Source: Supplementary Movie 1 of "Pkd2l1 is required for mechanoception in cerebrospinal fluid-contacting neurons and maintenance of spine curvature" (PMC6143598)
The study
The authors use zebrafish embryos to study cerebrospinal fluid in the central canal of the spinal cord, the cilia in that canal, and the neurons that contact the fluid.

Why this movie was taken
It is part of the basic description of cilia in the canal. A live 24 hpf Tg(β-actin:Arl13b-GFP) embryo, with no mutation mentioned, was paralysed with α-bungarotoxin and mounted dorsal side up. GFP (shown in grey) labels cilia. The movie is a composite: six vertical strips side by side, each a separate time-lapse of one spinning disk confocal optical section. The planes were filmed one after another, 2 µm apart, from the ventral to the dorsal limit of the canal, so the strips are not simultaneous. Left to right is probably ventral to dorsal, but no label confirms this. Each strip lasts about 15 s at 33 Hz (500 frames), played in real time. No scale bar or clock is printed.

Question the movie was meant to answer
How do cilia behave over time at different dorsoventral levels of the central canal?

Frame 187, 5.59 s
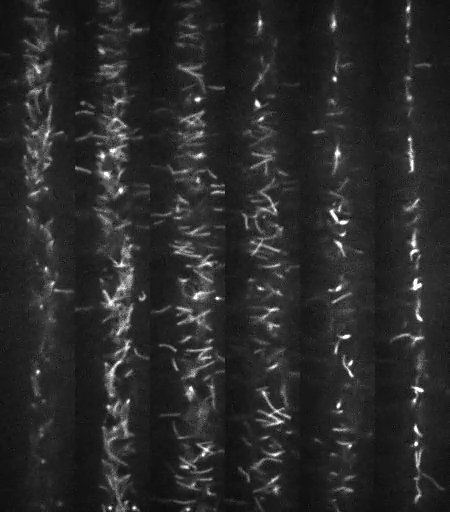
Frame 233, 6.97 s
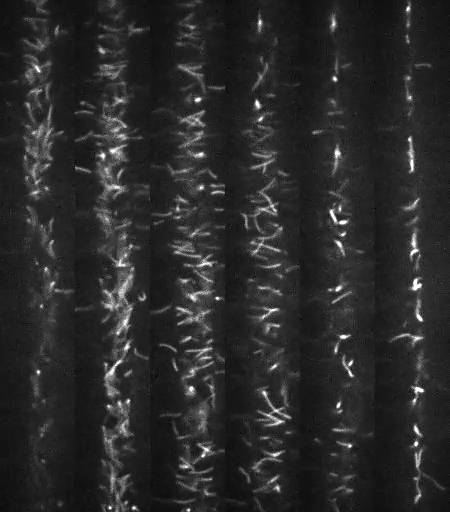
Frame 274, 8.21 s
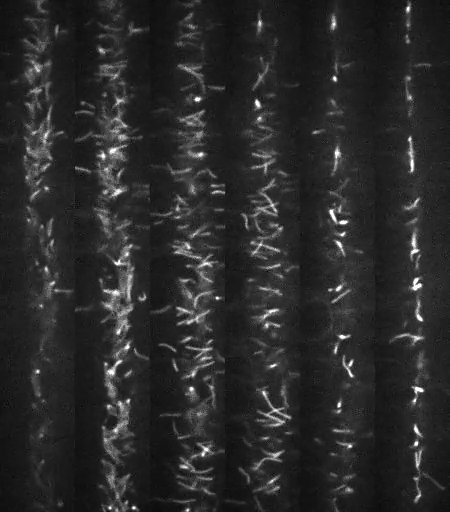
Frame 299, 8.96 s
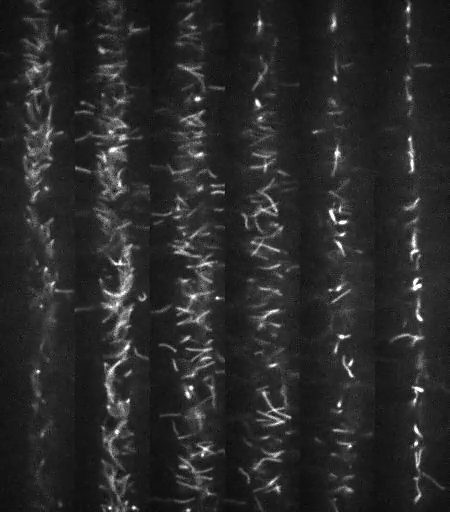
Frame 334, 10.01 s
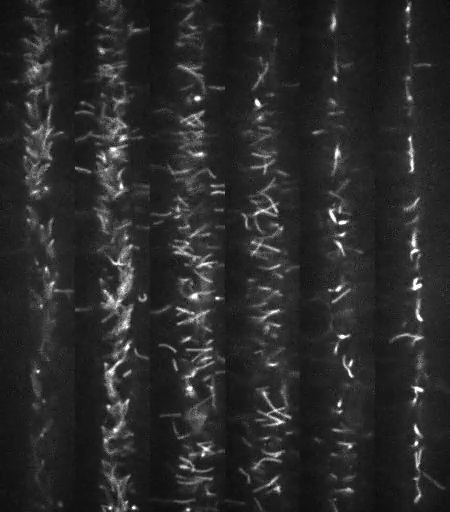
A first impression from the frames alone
Two free particles, about 7 s apart, reach nearly the same point against the prevailing drift. Around 6.9 s and again at 14.5 s a compact bright particle lies at almost the same point beside the crossed cluster. According to the notes, each reached it by moving against the direction of nearly all other particles. The first slowed there, turned back by about 7.7-8.2 s and left in the usual direction. The second lingers to the end. Repetition at one site suggests a fixed recirculation cell or stagnation point, not random motion. The crossed cilia themselves do not beat, so the eddy may be driven by the neighbouring beating cilia or by still cilia acting as an obstacle. Local vortices are already reported in this canal, so the new part would be one tied to an identifiable mix of still and motile cilia, and a possible trap that prolongs contact of vesicles with the wall.

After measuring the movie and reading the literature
Two drifting specks follow one spinal-canal path
In the fluid-filled canal of one zebrafish embryo's spinal cord, two bright specks about seven seconds apart moved tailward along nearly the same curved path and slowed at the same point, and one of them probably came back headward on the other side, as a local eddy of the kind already described there would make it do.

The tests that would settle the mechanism, beads filmed in several planes at once and removal of a beating neighbour, cannot be run on this movie. What follows is two specks, at one site, in one embryo.

The canal carries fluid tailward near its floor and headward near its roof. The third strip lies between. My tracks ran mostly caudally one plane below (6 of 7), rostrally one plane above (4 of 4), and both ways here (8 and 5); a few tracks are cilia. So moving "against the drift" is true of this plane but ordinary for the canal.

Two of two specks take nearly the same route. Speck A enters from the right, passes through the gap in a crossed group of cilia and slows at about (330,54) near 6.9 s. Speck B does so from 13.9 s. B's points lie a median 0.3 µm and at most 0.7 µm from A's path, and the slow points agree within about a pixel. Compared at equal height the gap is wider, 3 to 5 pixels, and 4.4% of randomly shifted paths match as well. The pair was chosen after viewing, so the match is suggestive, not decisive.

A return is seen at most once. A fades, and a spot of equal brightness appears 0.3 s later to the left and travels headward. It is probably A, but B is almost equally bright, so brightness does not identify a speck. The turn was not seen, and B only creeps back before the movie ends. Layered two-way flow remains a serious rival: just below and above this point, other tracks run in opposite directions.

The claim that the crossed cilia are still is only partly right. The left arms show no rhythm. The right arm and crossing point share a band near 11 Hz, probably aliased, although the right shaft fluctuates no more than the left arms. What drives the flow is untested. The "trap" lasted about 0.3 s for A and at least 0.6 s for B, and adhesion could contribute.

Other movies show other embryos from the side. Movie 3 keeps part of its local flow pattern between halves (r = 0.60 and 0.37); Movie 2 was too sparse. Neither tests this site.

The source paper already reports local vortices, citing Movies 2 and 3; Fig. 1, Fig. 2 and Supp. Figs 1-2 show no such site. Thouvenin and colleagues reported recirculation in wild type and simulated it from alternating active and passive patches. This is probably an instance of that; only the view of specks and individual cilia together is new.

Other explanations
1. Layered two-way flow without a closed eddy (about 25%). FOR: plane 3 is at the reversal level; opposite tracks occur just below and above the site; A is lost for 8 frames and no turn was seen. AGAINST: the left spot follows within 0.3 s at the same brightness.
2. Transient adhesion to the dim cilium at about (325-332, 52-62) as the main cause of slowing (about 10%). FOR: both stop beside it; B stays to the end. AGAINST: A leaves the point; both creep.
3. Chance coincidence of unrelated paths (about 5%). FOR: 4.4% of shifted paths match as well, and one of 10 other pairs is also close. AGAINST: both the curve and the slow point agree.
4. Ciliary tip or aliasing artefact (<3%). AGAINST: compact spots cross dark lumen for more than 4 µm.
The first-reader point that these are two different particles is likely but unproven: B's brightness is close to A's and its origin was not seen.

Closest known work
Nearest: PMC6989091 (Thouvenin et al., eLife 2020; opened as passages; its figures not viewed). SAME: same canal, bidirectional flow reversing near mid-canal, "a few regions of recirculation, commonly referred to as vortices" in bead trajectories, and simulations giving recirculation from alternating active and passive regions or from neighbours with different beat frequencies; dorsal beating cilia are also said to create recirculation locally. DIFFERS: lateral bead movies and simulation, whereas here two GFP-bright specks are seen from above among individual cilia. LEFT AS NEW: one illustrated site with the cilia visible.
PMC6143598 (source, opened): states local vortices.
PMC9495466 and PMC10617989: openings in search results only, not opened.

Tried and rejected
Looked first at the wrong cluster (y 450) and a blur at y 405-430; found the right site by kymograph. The first tracker broke A and missed B; guided localisation, whose waypoints I set by eye, and a velocity-predicting linker recovered them. A faint possible visitor at f100-115 was not counted. Lag-1 velocimetry of Movie 3 failed through pixel locking; at lag 6 it recovers rostral dorsal flow but only weak caudal ventral flow (mean 0.11 µm/s), below the published speeds. A brightness test of identity was run and does not discriminate A from B. My first draft called chance a poor explanation on the path alone; the shift test (4.4%) makes that weaker.

